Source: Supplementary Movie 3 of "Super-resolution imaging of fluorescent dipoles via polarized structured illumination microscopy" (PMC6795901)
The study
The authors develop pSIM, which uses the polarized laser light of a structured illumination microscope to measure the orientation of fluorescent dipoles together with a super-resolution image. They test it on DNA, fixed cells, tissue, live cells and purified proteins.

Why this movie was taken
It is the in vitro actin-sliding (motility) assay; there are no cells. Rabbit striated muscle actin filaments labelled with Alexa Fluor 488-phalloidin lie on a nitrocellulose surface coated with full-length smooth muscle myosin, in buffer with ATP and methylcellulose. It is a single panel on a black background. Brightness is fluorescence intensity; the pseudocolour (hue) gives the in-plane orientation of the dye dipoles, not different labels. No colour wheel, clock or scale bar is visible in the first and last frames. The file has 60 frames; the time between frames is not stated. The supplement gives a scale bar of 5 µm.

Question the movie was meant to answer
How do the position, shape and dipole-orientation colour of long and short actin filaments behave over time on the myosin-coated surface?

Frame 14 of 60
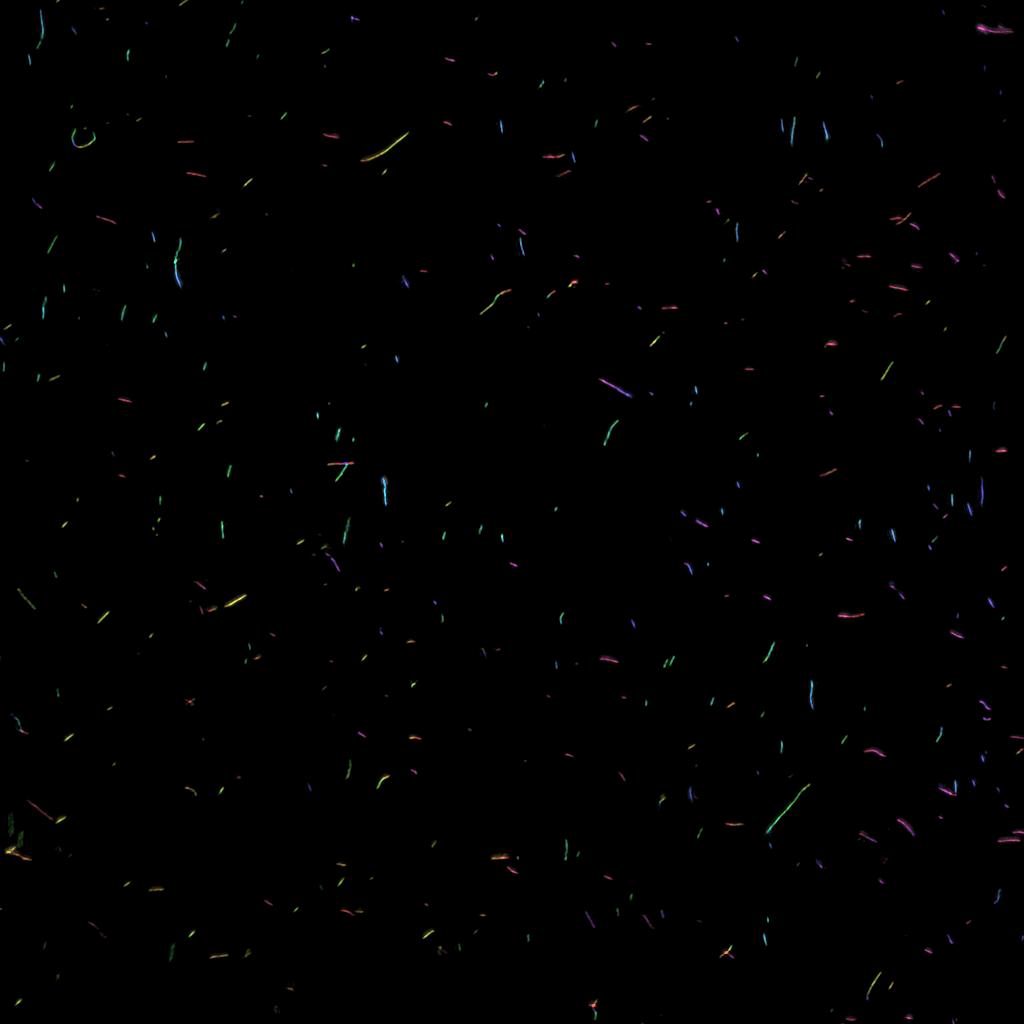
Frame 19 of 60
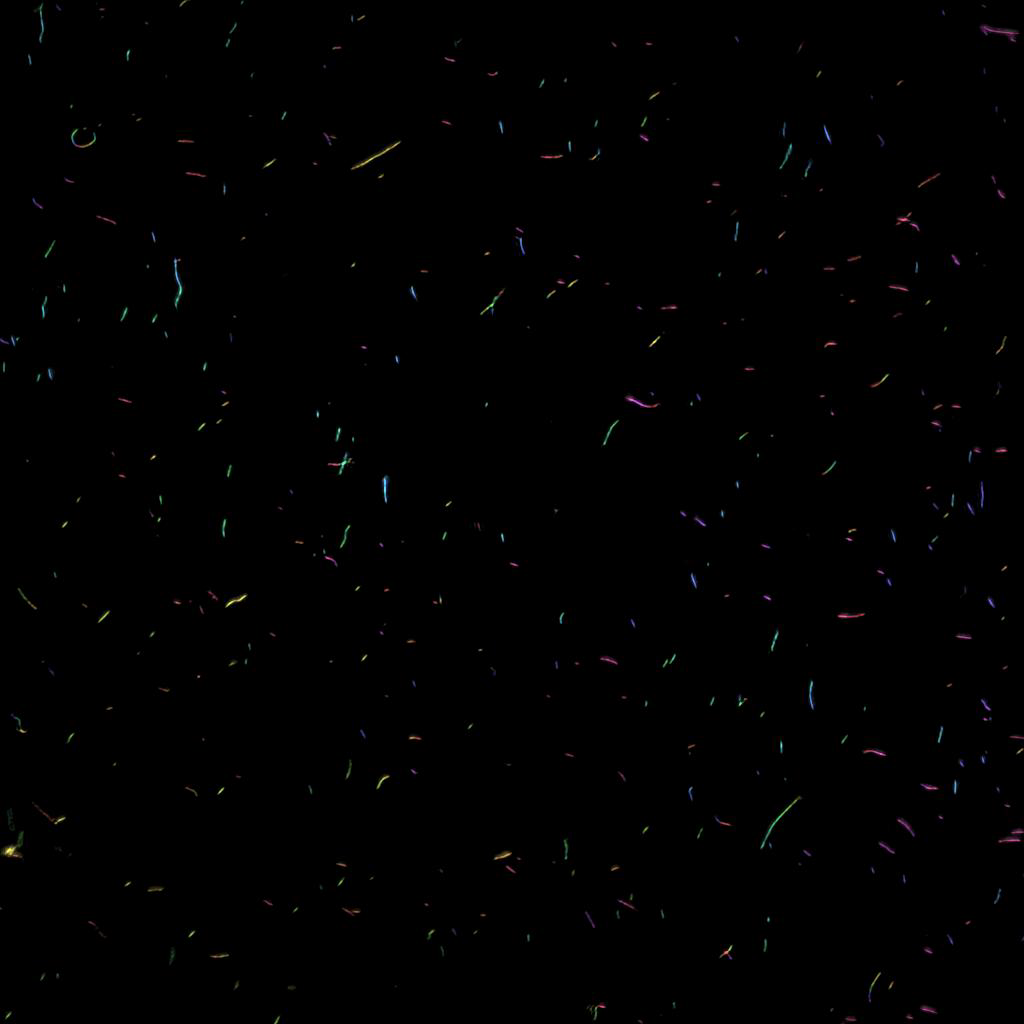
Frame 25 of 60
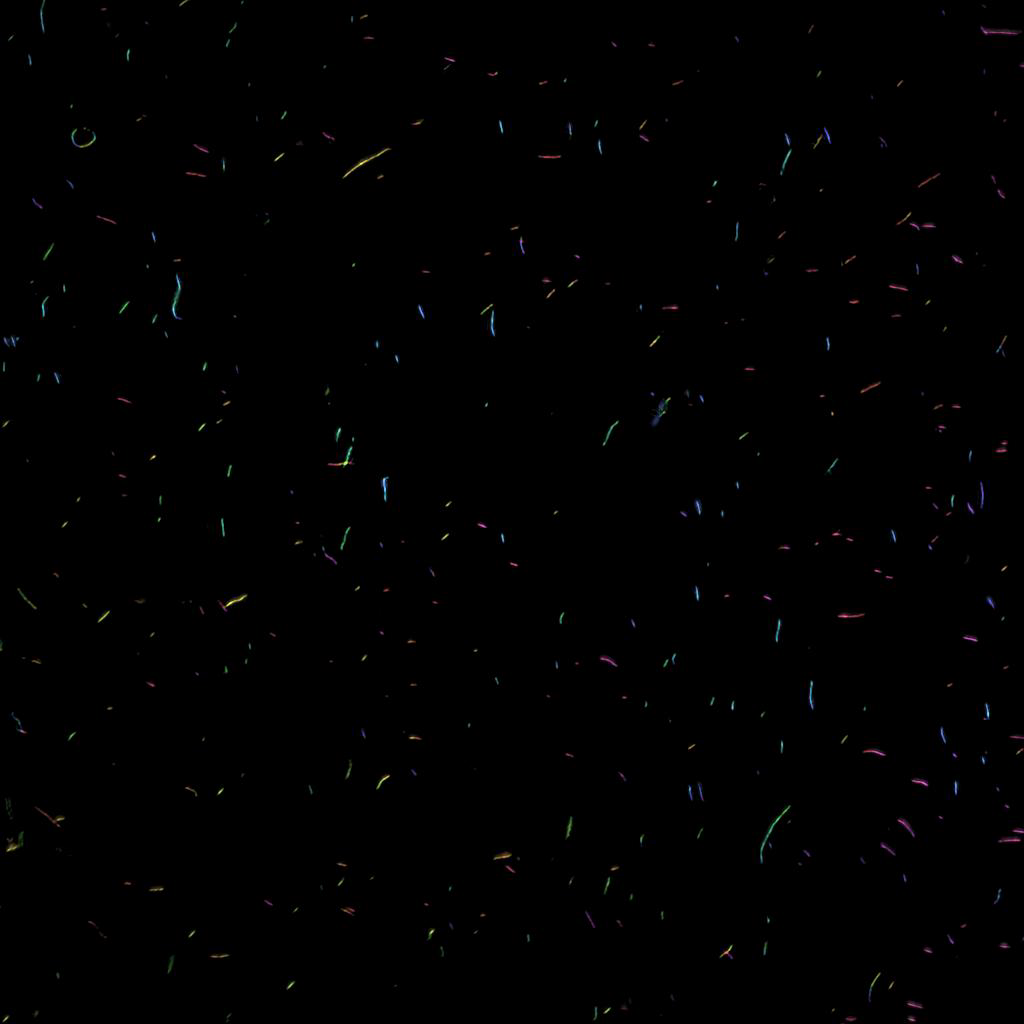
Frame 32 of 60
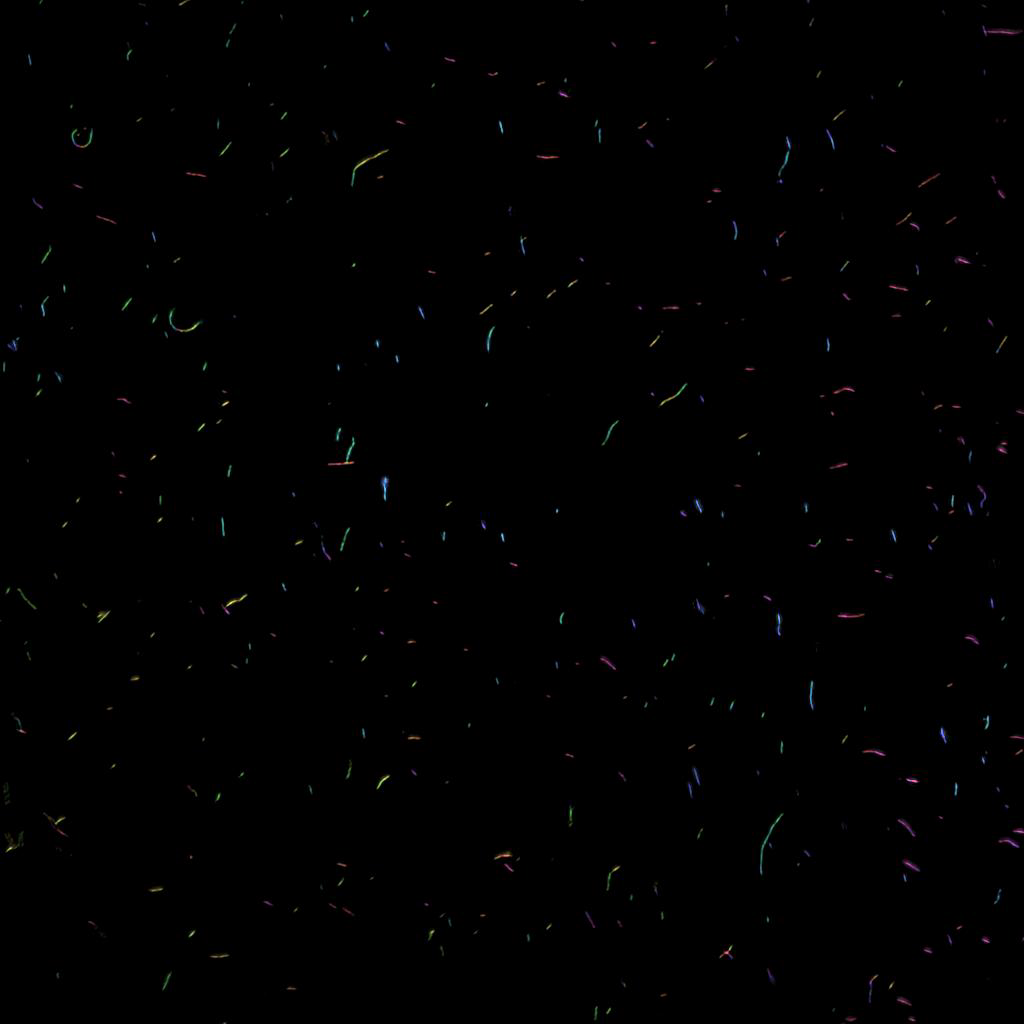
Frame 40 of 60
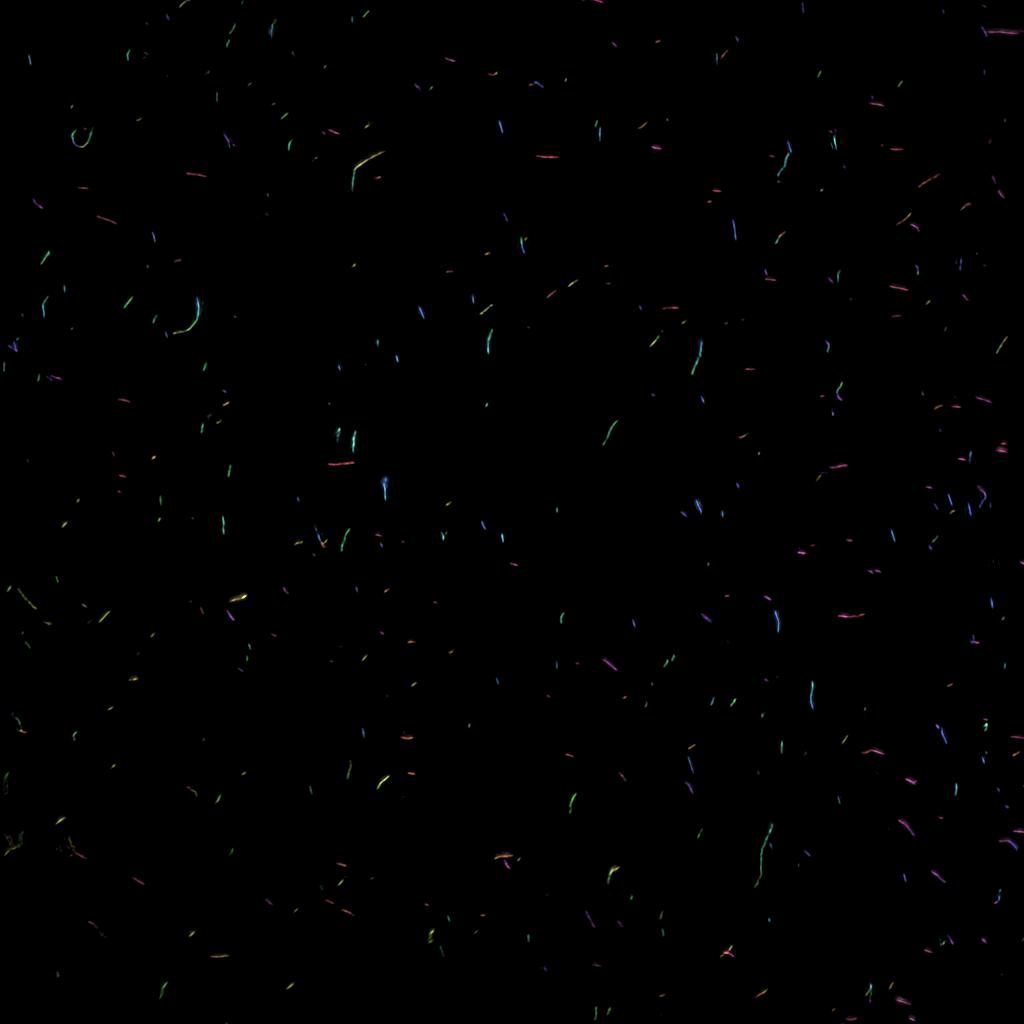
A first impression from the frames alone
A filament driven into a held point shortens in projection while its upper end becomes a hook, then a bulb. This filament is not in the notes. Seen: it first advances upward, then its upper end stops. The visible rod shortens over the following frames, the upper end becomes a small hook around frames 21-22 and a rounded, hazy bulb around frames 31-40. The bulb's dipole orientation stays close to, but not identical with, that of the stem. Inference: rear heads keep feeding actin into a held tip, packing it into a bend below clear resolution, or the tip lifts and fluctuates off the surface. A full loop should contain many orientations, so the narrow range favours a tight hairpin or a fluctuating tip. Such hidden folding would make a filament look shorter without losing actin, and could precede breakage.

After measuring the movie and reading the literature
Actin filament jams tip-first and folds up
In one movie, one actin filament sliding on myosin stops at its front tip while its rear keeps coming, so it looks about 27% shorter, yet for the first 40 frames its brightness does not fall to match, suggesting that the missing length is bunched at the stuck end rather than lost.

Untested first: the fold itself. There is no end label, no axial view and no raw polarization data, so what holds the tip, and whether the front is folded, broken but retained, or lifted, is inference from one filament.

In this assay myosin heads on the surface push actin filaments along. One upright filament starts as a straight rod of about 34 px sliding up at about 4 px per frame. By frame 6 its front stops. Its rear creeps on another ten pixels, roughly seven times slower, and halts by about frame 25. Drift is at most 0.2 px. The rod loses about 27% of its length. This begins earlier than the first reader said and is over before the bulb of frames 29-40.

The key test is whether light is lost with length. Corrected total intensity in frames 23-40 is 1.07 of that in frames 3-10, and 0.97 to 1.14 across reference choices. Losing the missing piece should give about 0.71. A real breaker, measured from its track, does fall, from 6.8k to 2.2k. So loss before frame 40 is unlikely. Row-summed intensity rises at the stuck end to about twice the stem's, while the stem does not brighten, which speaks against two filaments telescoping. No separate piece is seen arriving.

The doubled zone, 8-10 rows, matches the lost 10 px, as a folded-back front segment would give. Two measurements go against a simple fold. Peak brightness at the head is no higher than in the stem, so the gain is in width. And two strands that close would bend about three times more tightly than actin is said to tolerate. A kink, a retained break, or a partly lifted fold remains possible. Steep lifting alone should dim the dye and is less favoured. After frame 40 the total falls about 20%; bleaching spread, lifting and late loss cannot be separated.

The colour argument fails: the hook points about 45 degrees off the stem yet carries the stem's hue in constant blocks.

The source paper does not mention the event; Fig. 4a shows this filament only as a still. The process is known. Rastogi and colleagues saw leading tips slow while trailing ends continued, forming a kinked bright spot before breaking. What is left is one clear case among 65 tracked filaments, with an intensity budget and no visible separation for 20 or more frames, one weak second candidate whose total rose, and no independent movie. Real, but a modest variant.

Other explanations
1) Tip lifted and fluctuating, about 30%. For: haze, tip jitter, widened head without a brighter peak. Against: phalloidin-AF488 actin has high polarization factor (0.82, Supp. Fig. 7 caption), so a steep tilt should dim it, yet the total is 0.97-1.14 of its start. Lift after f40 is possible. A partly lifted fold is compatible with everything.
2) Piece lost, or end depolymerizing, in f5-40: under 3%. Expected 0.71, observed 0.97-1.14; the same kind of measure detects a real breaker (track 256). Loss after f40 is not excluded.
3) Separate short filament or aggregate arriving: about 5%. None seen joining in f5-40. A faint spot lies above the tip in f3-4.
4) Two filaments telescoping: about 5%. For: brighter per length than most (626, others median 365, 95th percentile 538), so a doublet is possible. Against: density was uniform along the rod in f1-2, and later the head gained, not the stem.
5) Reconstruction, display or codec artefact: about 2%. No drift, almost no clipping, smooth end motion; gamma 0.5-2 does not remove the result. The fork at the rear in f4 is probably motion during SIM exposures.

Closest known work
Nearest: PMC4995457 (Rastogi 2016, passages opened). In the HMM motility assay the leading tip slows while the trailing end continues, a kink forms and shows as a bright spot, then the filament breaks. Same: stalled front, advancing rear, bright tight bend. Left as new: one filament with an intensity balance, and a compact head at the tip that stays 20 or more frames without visible separation.
PMC3545444 (opened): myofilaments buckle, break and compact actin with about doubled intensity near breaks; breaking curvature 5.6/um. Differs: mobile myofilaments on membrane-bound actin.
PMC12056559 (opened): simulated filaments pinned at one end rotate, beat or fluctuate, including 1 um filaments. Differs: no sub-resolution packing described in the passages read.
PMC9719553 (opened): pinned microtubule tips, strong bending, breaking.
PMC7948409 (opened): discusses buckling and breakage at sharp turns.
PMC5805308 (opened): vertical forces; nothing on tip lifting in the passages returned.

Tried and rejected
Conservation through f60: rejected, total drops about 20% after f40. Hue range to separate hairpin from loop: rejected. Modulation depth from colour saturation: head and stem both 0.50-0.60, but saturation need not encode it, so the proposed modulation test was not run. Tight comparator boxes failed or merged with crossings; replaced by constant-length tracks, static objects and a real breaker. Repeat search: mainly crossings, breaks and merges. Movie 4 crop of this filament was misplaced and not repeated, since it is the same recording.

